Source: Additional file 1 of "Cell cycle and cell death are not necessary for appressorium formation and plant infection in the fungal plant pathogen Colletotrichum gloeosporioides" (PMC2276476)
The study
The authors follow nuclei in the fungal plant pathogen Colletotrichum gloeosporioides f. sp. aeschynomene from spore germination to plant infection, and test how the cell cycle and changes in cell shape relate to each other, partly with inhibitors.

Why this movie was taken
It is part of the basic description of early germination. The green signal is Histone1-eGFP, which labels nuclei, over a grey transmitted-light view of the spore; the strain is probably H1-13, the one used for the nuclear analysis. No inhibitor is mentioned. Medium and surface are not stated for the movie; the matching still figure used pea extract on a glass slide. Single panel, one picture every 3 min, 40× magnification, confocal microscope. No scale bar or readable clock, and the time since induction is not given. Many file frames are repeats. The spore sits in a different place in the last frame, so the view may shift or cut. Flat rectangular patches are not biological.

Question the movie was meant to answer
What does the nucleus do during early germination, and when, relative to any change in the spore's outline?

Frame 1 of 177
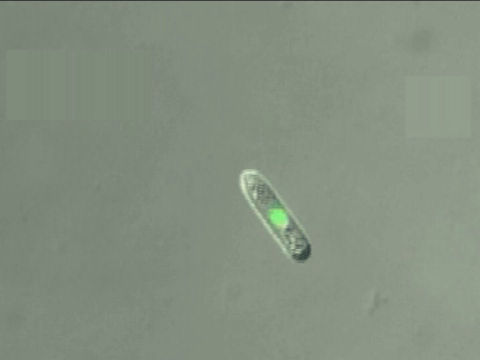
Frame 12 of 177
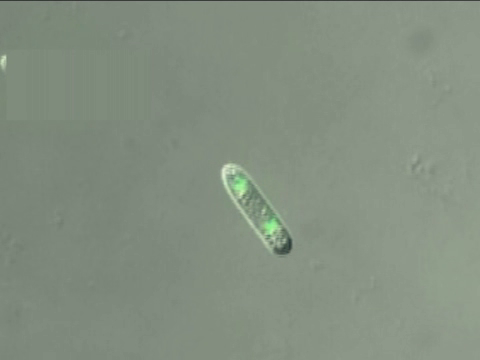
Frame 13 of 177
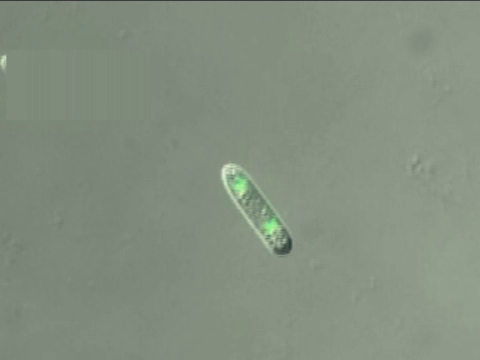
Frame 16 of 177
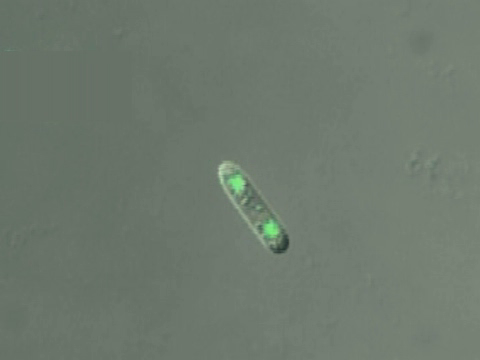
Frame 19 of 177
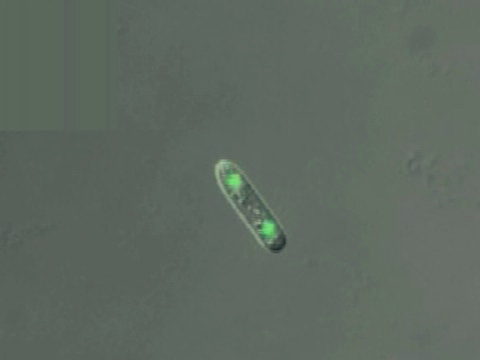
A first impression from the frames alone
The spore completes one mitosis and waits about 45 min before its outline changes. Seen: one Histone1-eGFP mass through frame 10, two by frame 12, a smooth rod through frame 65, and a bud by frame 70. Known: in several fungi, polarity is established before or independently of the first mitosis, so a full division in an unswollen spore is notable. Inference: germination in this spore may be licensed by, or simply timed after, completion of the cell cycle. The lag assumes 3 min per distinct picture. Order in one spore does not show dependence, and invisible polarity could have been set earlier.

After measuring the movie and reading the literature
Fungal spore divides its nucleus before sprouting
In both fully filmed spores the single nucleus splits 45 to about 75 minutes before a sprout appears, as the source paper already reports, but that paper's drug experiments show sprouting does not need the division.

These films cannot test cause: nothing in them blocks division or marks polarity. What they show is an order. In 2 of 2 spores filmed through both events, the nucleus divides before the outline changes; a third spore had already divided when filming began and budded later.

In the main film one nucleus sits at mid-cell in the first three pictures, and two are present in all 46 that follow. The spore does not lengthen or measurably widen before budding, though swelling smaller than the focus-dependent scatter in width would be missed. Signal outside the side wall leaves its baseline in picture 19 (frame 66), while the far end of the same wall stays low. The opposite wall rises too, but only two pictures later. By eye a bright wall spot precedes the bump by one picture. The lag is 45 min at the stated 3 min per picture, with 42-48 min covering the choice of onset. The first reader's observation is right.

In S2 the right-hand spore divides at frame 37 and shows a bud by eye at frame 203, about 69 min later. A bud score there is noisy and clears its baseline only at about 78 min. The two lags differ, but two spores in two films cannot show real variation. Light stress could lengthen both: the main film's tube slows and its spore never divides again in 135 min, where the text gives about 90.

The interpretation, that completing the cycle licenses germination, came out against in the paper's own test. Hydroxyurea stopped division, yet 85% of spores germinated by 6 h against 93% of controls, and all three pictured treated spores carry one nucleus and a tube. At 3 h they lagged, 46% against 89%, so a speeding role remains possible, as does a drug side effect. Latrunculin blocks both processes, so they are not fully independent either. The likeliest account, inferred rather than seen, is a shared induction running both in parallel, with mitosis usually first.

The finding is in print. The paper states that the first division always precedes the germ tube, the film's legend repeats it, and Figure 1 shows the stages. Its abstract says the cell cycle always lags behind morphogenesis, which does not fit this first division. A study in C. fructicola also finds germination independent of nuclear division. Only the two per-spore lags remain unprinted. A polarity marker, with sparse illumination and many spores, would show whether the bud site is chosen before mitosis.

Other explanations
1. Mitosis licenses budding (the reader's idea). For: order in 2 of 2 spores. Against: HU and benomyl spores bud. Absolute requirement 0.03; accelerator 0.15.
2. The authors' model: growth initiation comes first and the cell cycle depends on it. For: LatA blocks both; in S2's left spore the second division (pictures 35-36) follows tube growth. Against for the first cycle: 2 of 2 spores divide before any visible outline change; hidden polarity, or a direct need for actin in mitosis, is untested. About 0.25 as a contributor; it can coexist with the best explanation.
3. Imaging stress lengthens the lag. For: both lags lie at or beyond what the Figure 1 windows suggest (mitosis 75-90, tube 90-120 min); the S1 tube's lateral reach slows after about 99 min; S1 stays at two nuclei for its last 135 min and S2's left spore needs more than 99 min to its second division, against about 90 min in the text. Against: population windows are not single-spore lags, medium is unstated, and reach ignores tilt and bending. No unilluminated comparison exists. About 0.3; does not explain the order.
4. Splice, focus or display artefact. Against: regular steps, nuclear count constant over 46 pictures, flat far-end control. Below 0.03 for the order.
5. The nearby daughter nucleus sets the bud site. For: bud beside a nucleus. Against: a single, off-end nucleus in HU spores with the bud near an end (Figure 2c). 0.1.

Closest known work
PMC2276476 (source, opened; the nearest): same order, same film, same inhibitor tests. Left as new: only two per-spore lags, 45 and about 69-78 min.
PMC13115315 (Colletotrichum fructicola, passages read): HU conidia germinate with no significant difference from control, so germination is independent of division. Differs: benomyl blocks germination there, and HU lowers appressorium formation; no mitosis-to-bud lag in the passages read.
PMC9600679 (C. orbiculare, passages read): G1/S control in appressoria; not about the bud.
PMC5266329 (Magnaporthe oryzae, search entry only): not opened; a lead, not a test.

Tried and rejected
A first tube-length measure failed because the mask pinched off at the tube base; its replacement path length jumped when the body fit failed, so only lateral reach was used. One S2 zoom was aimed at the wrong end of the spore and redone. The S2 bud score is weak: its opposite-wall control reaches 9.7 before the bud, so S2 onset rests mainly on the eye. In S2 late pictures the threshold loses dim nuclei (5 objects, then 3), so late counts there are not used. Green fading in S1 at frames 30 and 55-77 recovers by frame 81 and coincides at frames 30 and 73-77 with a visible focus change, so it was not read as chromatin behaviour.

